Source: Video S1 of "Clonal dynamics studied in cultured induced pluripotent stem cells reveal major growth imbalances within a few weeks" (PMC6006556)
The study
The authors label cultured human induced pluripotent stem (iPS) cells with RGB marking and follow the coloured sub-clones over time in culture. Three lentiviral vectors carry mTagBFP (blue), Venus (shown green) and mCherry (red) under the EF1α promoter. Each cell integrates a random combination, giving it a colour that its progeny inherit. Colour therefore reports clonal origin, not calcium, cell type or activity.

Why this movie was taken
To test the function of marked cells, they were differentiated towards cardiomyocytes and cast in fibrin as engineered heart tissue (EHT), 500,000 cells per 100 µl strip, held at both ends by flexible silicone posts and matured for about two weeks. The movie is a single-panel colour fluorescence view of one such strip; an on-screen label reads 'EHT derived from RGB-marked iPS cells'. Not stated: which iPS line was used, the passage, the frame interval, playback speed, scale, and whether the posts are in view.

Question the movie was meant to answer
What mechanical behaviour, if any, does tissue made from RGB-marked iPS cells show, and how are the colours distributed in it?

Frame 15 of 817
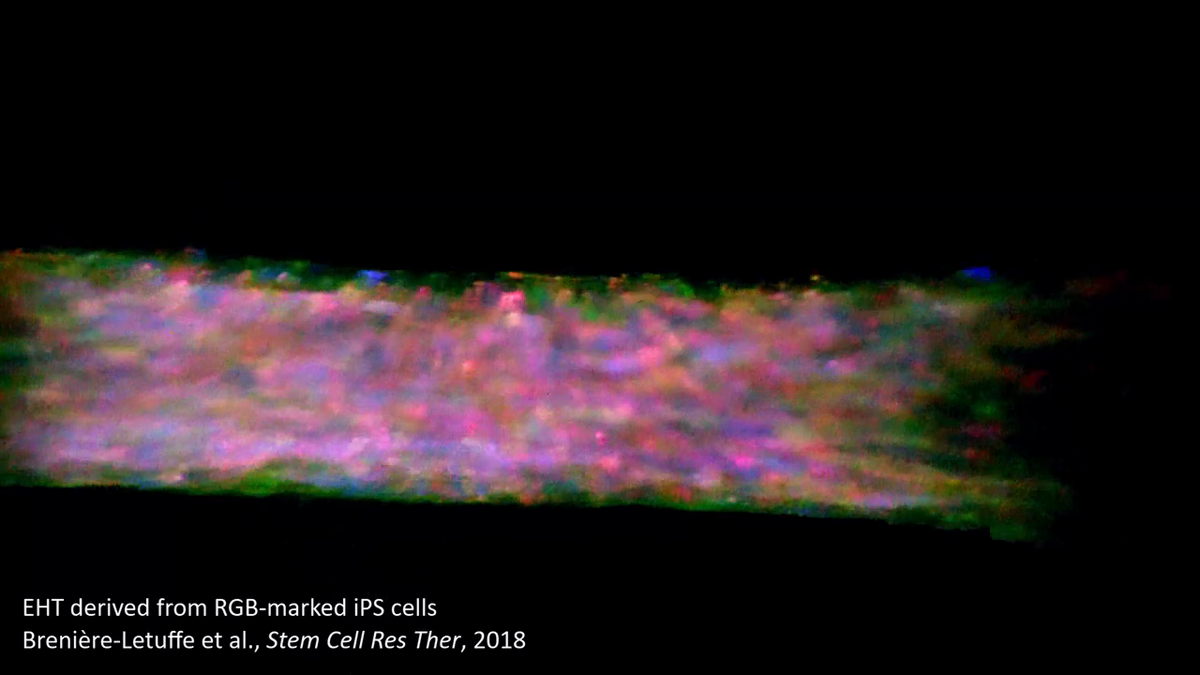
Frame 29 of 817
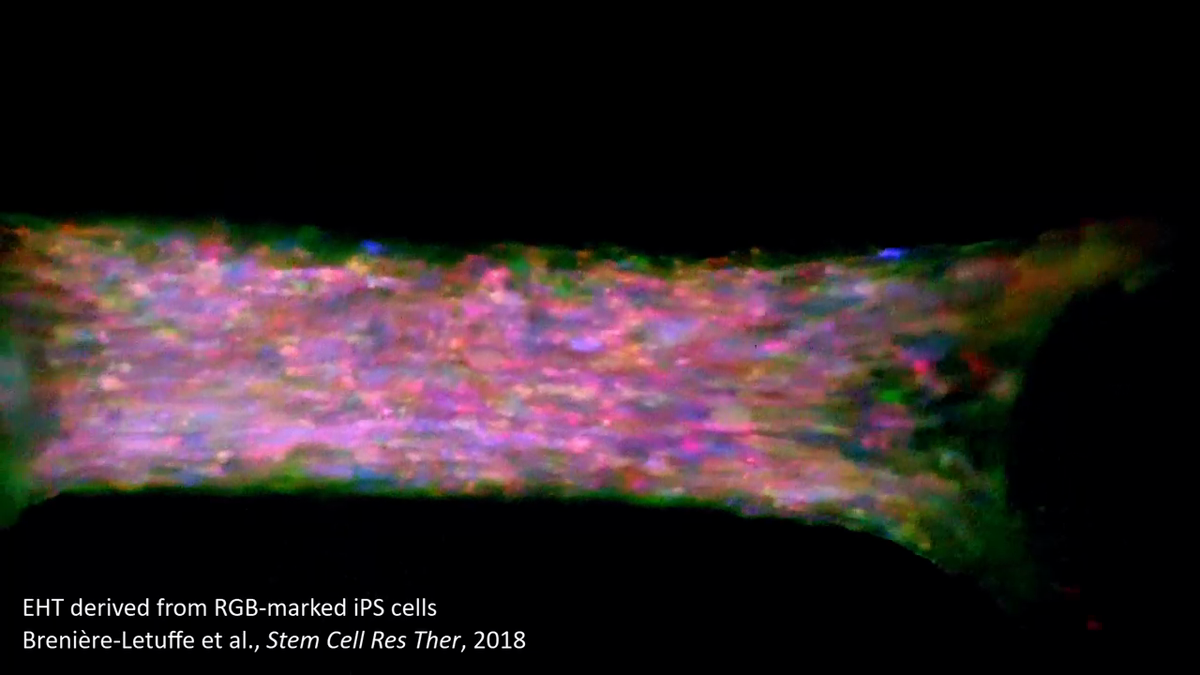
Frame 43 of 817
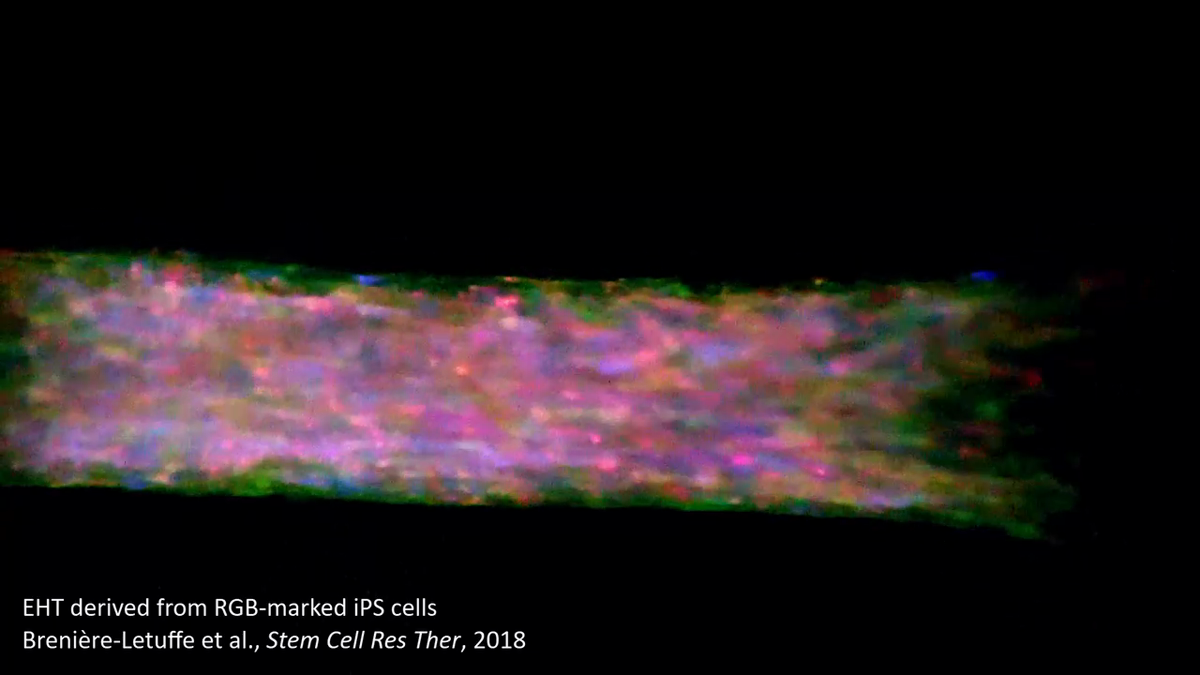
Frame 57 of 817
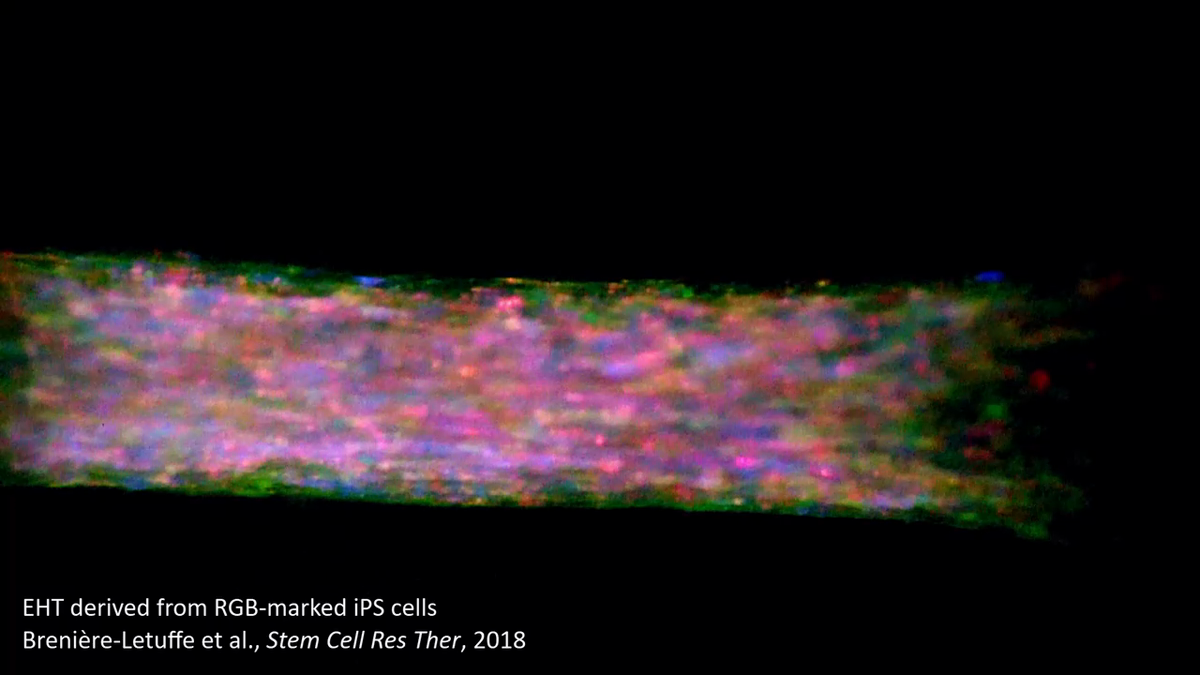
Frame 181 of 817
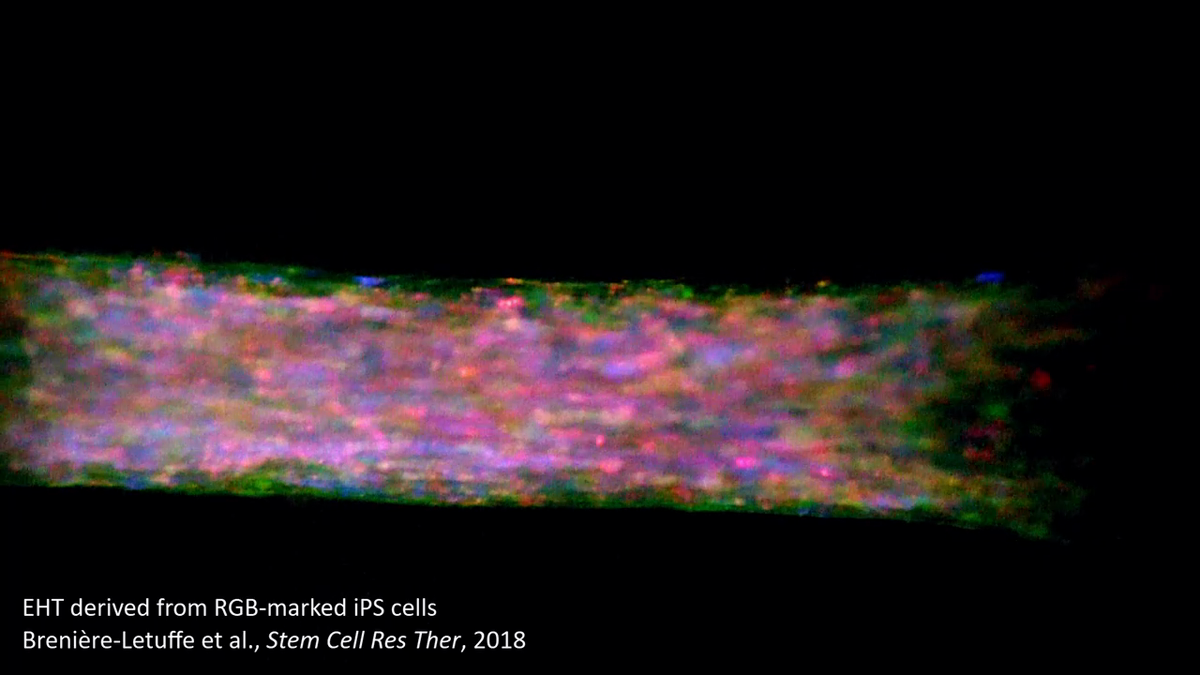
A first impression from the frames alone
The tissue returns by a different path: each beat traces a loop, with the strip displaced away from the visible post during relaxation. Seen: in upstroke or near-peak frames (24, 140, 304, 420, 537, 697, 700) this marginal patch lies slightly toward the visible post from its resting place. In relaxation frames (94, 210, 490, 601, 603, 659, 770) it lies clearly on the other side of rest, then drifts back. Frames 697 and 659 show it at about the same sideways displacement but different positions along the axis. The offset has the same sign in many beats, so it is locked to the beat and is not stage drift. Note 11 reported the displacement for one relaxation only. Established: a strip carrying one uniform force between two purely elastic posts should retrace its path if all segments activate and relax together. Inference: the loop therefore points to delayed recoil or drag at one post, or to later relaxation in the tissue beyond this patch at the far end. The even stretch of both visible halves (601-603) favours asymmetric posts or attachment, but does not exclude a late far-end segment outside the view.

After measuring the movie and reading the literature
Beating heart strip returns by another path
In every beat of the one filmed strip of lab-grown heart muscle, coloured patches go out and come back by different paths, because the end near the visible post trails the other end both on the way in and, more strongly, on the way back; why it trails cannot be settled from this film.

The tests that would settle the cause cannot be run on this film: the left post is never seen, the right one only near peak, there is no second movie, and stiffness, scale and frame rate are not given. What follows separates what is seen from what is inferred, and applies to one strip.

Seen. The first reader's loop is real. The blue patch sits 6 px towards the visible post while the tissue contracts and 9 px away from it while it relaxes, compared at the same sideways displacement: a gap of 14.7±0.7 px in 14 of 14 beats, with the resting position kept within 0.6 px. Patches tracked in single colour channels behave alike, and a colour centroid agrees, so channel timing, drift and tracking bias do not explain it.

The whole visible strip takes part. At equal shortening its centre lies 11 px further from the visible post in relaxation than in contraction in 13 of 13 beats, while sideways position nearly retraces. At a quarter of peak shortening all 18 positions measured shift the same way.

The end at the visible post trails in both phases. In contraction the left end leads slightly, 55% against 46% of peak, in 13 of 13 beats, which corrects my first version. In relaxation the difference is large: 11% against 33% of displacement remains eight frames after peak, and 0.7% against 12% four frames later, again 13 of 13.

Inferred. A slower right end, through drag, compliance, seating or slip, is the simplest reading (about 50%). Tissue seating does alter post displacement and apparent relaxation speed in other EHTs. The reader's alternative, late tissue beyond the left of the view, predicts the same signs and keeps about 25%. The nearest visible segment offers it no support: it relaxed later than the rightmost in 0 of 7 or 2 of 9 measurable beats, depending on template. The control shows the limit: a 4-frame delay would have been detected in every measurable beat, a 2-frame delay would not.

Against my reading: the leftmost segment is slightly early, so strain is not perfectly synchronous; the rightmost may hold slightly more late shortening; focus changes leave out-of-plane tilt possible.

The paper reports only normal force and frequency, and none of its four figures shows an EHT. Conserved contraction-relaxation hysteresis loops are already published for beating hearts, and regional mapping of post-held tissues is routine. What remains is a new case of a known kind, in one strip.

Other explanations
1. Late-activating and late-relaxing tissue hidden left of the view (about 25%). FOR: explains both-phase lead of the left edge. AGAINST: the nearest visible segment shows no late relaxation: later than the rightmost in 0/7 beats (peak template), 2/9 (rest template). Control: an imposed 4-frame delay was detected in 7/7 and 9/9 beats, an imposed 2-frame delay in only 3/7 and 7/9, so a visible delay of about 4 frames is excluded but 2 frames or less is not. Nothing is measured beyond the frame.
2. Out-of-plane motion, tilt or parallax as posts bend (about 15%). FOR: sharpness changes through the beat and the post comes into view only near peak. AGAINST: sideways position almost retraces at equal shortening. Not excluded.
3. Whole-holder or fluid sway (about 5%). AGAINST: sideways retrace, rest position restored.
4. Imaging artefact (about 3%). AGAINST: single-channel loops, channel timing offsets of at most about 1 frame, two templates, independent centroid. A red-only brightening at about frames 535-660 does not alter the loop.
5. Travelling relaxation wave in visible tissue (about 2%). AGAINST: three central segments are within about 0.5 frame of each other; the small early leftmost segment is the only hint for it.

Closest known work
Nearest: PMC5387404 (opened, passages): video marker on beating hearts in situ; 'for every beat, a well-conserved contraction-relaxation trajectory, which was a kind of hysteresis loop', attributed to myocardial viscoelasticity. Same: a conserved loop per beat. Left as new: the loop in one post-held EHT, and its separation into visible strain and a one-way axial shift.
PMC10965069 (opened, passages): MicroBundleCompute, full-field displacement and subdomain strain including synchrony in post-held tissues. Same: measurement; no such loop in passages read.
PMC13492994 (opened, passages): asynchrony and heterogeneity metrics, 670 microbundles; no such loop in passages read.
PMC11304080 (opened, passages): tracks pillar deflections and discusses averaging versus summing them; nothing on a phase difference in passages read.
PMC12683227 (opened, passages): tissue height on straight pillars changes resistance, pillar displacement and apparent contraction and relaxation speeds. Supports unequal seating as a plausible cause; does not show this loop.

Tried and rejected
My earlier statement that the upstroke is symmetric at both ends: rejected by the per-beat count, left ahead in 13/13. A relaxation gradient with the left last, suggested by a few landmarks: rejected, dense tracking points slightly the other way. Chained tracking: failed closure by up to about 44 px, discarded. First whole-field tracking: false matches at far left in fast frames, superseded by a check. Sway: not supported by sideways motion. The kymograph script in a check ran out of memory; redone in a check. Segment half-times at the outer segments could be measured in only 7-11 of 13 beats.

